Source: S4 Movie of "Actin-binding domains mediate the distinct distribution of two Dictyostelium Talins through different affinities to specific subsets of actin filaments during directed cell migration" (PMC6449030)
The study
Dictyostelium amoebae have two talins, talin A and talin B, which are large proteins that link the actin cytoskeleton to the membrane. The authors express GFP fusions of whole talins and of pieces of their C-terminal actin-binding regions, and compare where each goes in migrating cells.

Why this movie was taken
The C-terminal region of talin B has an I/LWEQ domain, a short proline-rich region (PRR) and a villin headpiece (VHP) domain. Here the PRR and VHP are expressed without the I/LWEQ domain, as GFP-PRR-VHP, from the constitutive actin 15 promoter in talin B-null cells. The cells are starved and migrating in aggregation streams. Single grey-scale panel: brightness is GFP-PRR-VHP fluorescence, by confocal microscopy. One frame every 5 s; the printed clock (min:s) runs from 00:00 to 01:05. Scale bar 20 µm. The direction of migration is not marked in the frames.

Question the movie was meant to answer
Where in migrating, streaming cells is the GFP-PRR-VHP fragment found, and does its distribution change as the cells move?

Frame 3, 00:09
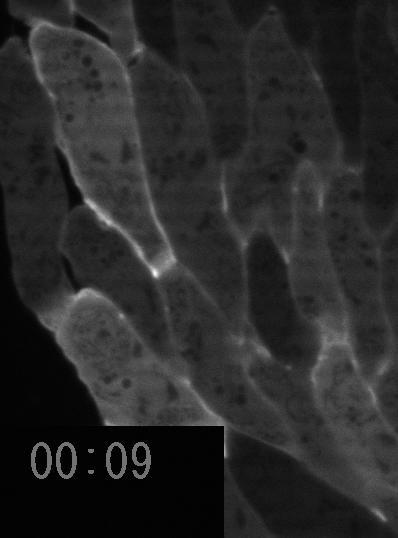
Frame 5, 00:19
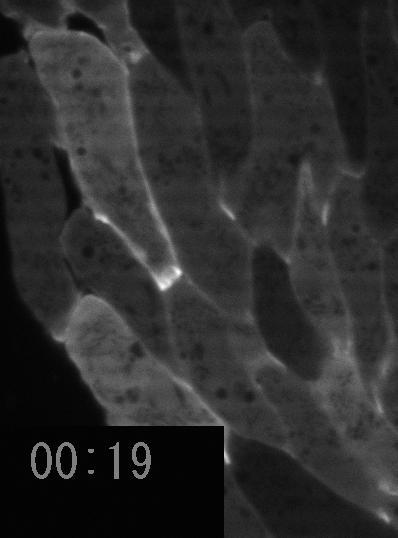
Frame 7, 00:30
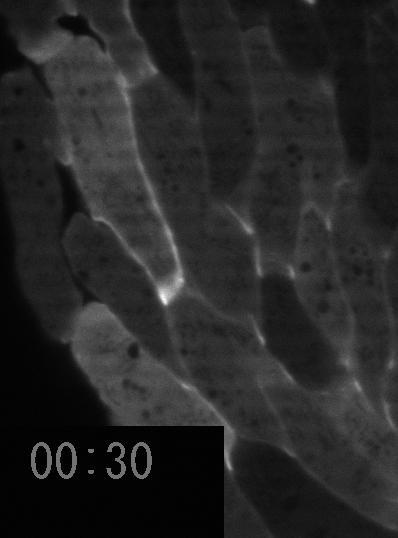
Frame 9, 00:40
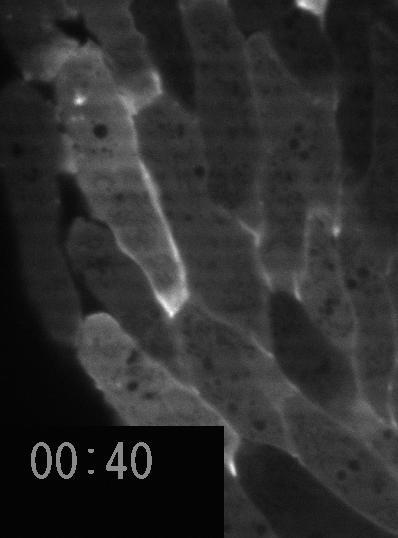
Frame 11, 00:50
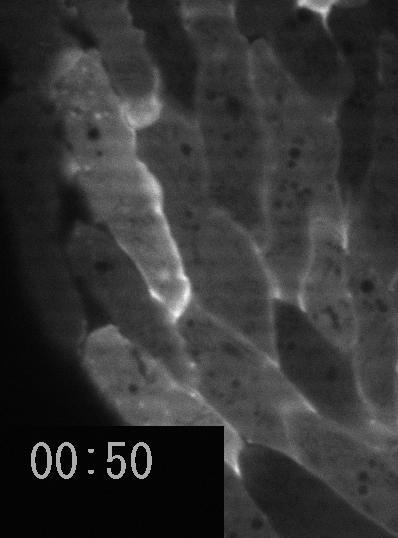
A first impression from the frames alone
A front's label switches on and spreads from one corner across a contact that already existed. Seen: the boundary between this follower and the cell ahead is visible but faint from the start to about 00:45. During that time the follower's label sits mainly as a short streak at the corner next to the darkest cell. Between 00:50 and 01:00 a hazy band, then a sharp concave crescent, extends from that corner along the contact, and by 01:05 it is patchy. Inference: end-to-end contact alone does not fix how much PRR-VHP is recruited. An episodic process inside the follower, probably an actin assembly burst spreading along the front from a pre-labelled site, could explain it. Spreading from a corner would suggest a small travelling actin wave, not a uniform contact response. The late focus change and an overlapping inclined boundary are the main alternatives.

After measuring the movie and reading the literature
A crawling cell's front label strengthens while touching
In one cell of a migrating file, a fluorescent actin-binding fragment at the front fades and then brightens and thickens while the cell stays pressed against the cell ahead, which fits an ordinary fluctuating leading edge better than a signal sweeping along the contact.

Untested first: there is no actin channel, stack or faster imaging, so neither the cause nor a travelling wave can be proved from this movie.

What is seen, in 1 of 6 fronts examined in S4, is a follower whose front label varies while it remains in contact with the cell ahead. A thin contact with a bright corner streak (frames 4-10) becomes a haze, a crescent and then patches. Mean excess over the cell ahead's cytoplasm rises from 0.51 to 0.89 between frames 9 and 13, then falls to 0.75; mid-contact width doubles to about 1.7 um. Ratios exclude display scaling. Contact alone therefore does not set the amount of label in this cell.

It is not a clean switch. Summed label was already 42.2 in frame 4, fell to 23.3 in frame 6 and reached 47.1 in frame 13. Against treating these as equal episodes, the contact shortened from 13.0 to 7.0 um, so label per um doubled, from 3.3 to 6.7. Nor is corner-to-far-end travel established: the centre of label shows no steady trend and the far end was bright in frame 10. One peak shift, between frames 13 and 14, favours travel.

An ordinary fluctuating leading edge is the best reading (about 62%). Tip advance doubled, from 8.5 to 16.1 um/min, and tracks label (0.79, n = 10). Against it, the link weakens to 0.59 (p = 0.07) once the trend is removed, label change does not follow advance, and the notch of the contact advances no faster late. In S2, with a longer talin B fragment, 5 of 6 fronts brighten by eye on contacts already there, while the field speeds up; 3 of the 5 could start at a corner and 2 do not. S1 gives no clear case; none was noticed in S3 or S5.

Focal-plane change remains at about 24%. Vacuoles vanish from the follower and cytoplasm brightens on both sides of the contact. The dark cell's edge stays sharp, which excludes blur but not a shifted section. A cAMP wave may pace protrusion, but S4 fronts do not rise together.

The source paper reports the probe at leading edges and shows similar bands as stills; Figs 1-7 were all opened and none plots this time course. The nearest paper opened beyond it, PMC3305346, describes shifting protrusion at Dictyostelium fronts. What is left as new is a description of one cell, and the finding should rank low.

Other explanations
(1) Change of focal plane, or an inclined front coming into the plane, as main cause: about 24%. For: vacuoles disappear from the follower, the band broadens, cytoplasm brightens, left field loses contrast. Against: local dark-cell edge stays sharp, though a sharp optical section would pass that test; label varied before the late change. A stack is needed.
(2) The same label packed into a shorter contact: part of (best), about 8% alone. For: sum changes little between frame 4 and 14, length halves. Against: the sum dips to 23.3 and recovers, and the band widens.
(3) Small actin wave running from the corner: about 5%. For: one peak shift and far-half rise in frames 13-14. Against: no steady travel of the centre, far end bright in frame 10. 5-s sampling is too slow.
(4) cAMP wave as immediate switch: about 1% for this cell. For: six S2 fronts brighten within about 30 s as the field speeds up, and waves run in streams. Against in S4: the large cell's front declines as this one rises. It may still pace protrusion.
(5) Display scaling: rejected. (6) Label in the rear of the cell ahead: unlikely, since streak and haze lie on the follower's side and the probe marks fronts, but one contact line cannot be resolved into two membranes.

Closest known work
Nearest: PMC6449030 (source; passages and figures opened): same probe, same cells, front location; differs in giving no time course. What is left as new is only a description: in 1 PRR-VHP cell the front label varied while end-to-end contact lasted.
PMC3305346 (passages opened): protrusive activity shifts continuously at Dictyostelium fronts and side curvature peaks stay still on the substrate as the cell passes; shape, not label, and not end-to-end contacts.
PMC7465517 (passages opened): pseudopods as recurring events with Ras and branched actin; no streams.
PMC6478855 (passages opened): cAMP waves and variable movement in streams; no actin label.
PMC7213982 (passages opened): contact following of locomotion; the passages found say nothing on front actin.
PMC2851664 (opening seen in search only): actin waves on the substrate-attached surface.
Searches covered open PMC titles and abstracts only.

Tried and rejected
Travelling label (centre and peak along jittered traces): no steady travel. Synchrony across S4 fronts (fixed boxes that mix cells): not synchronous. Link with advance: positive for the tip, absent for the notch, weak after detrending. Corrected from the first version: the early band was not equal to the late one per um of contact, and the tip-advance argument is weaker than stated. S2 side/contact boxes include the bright cell ahead; order there is indicative only. Texture of the cell ahead discarded as a focus measure (frame 14 includes the crescent).

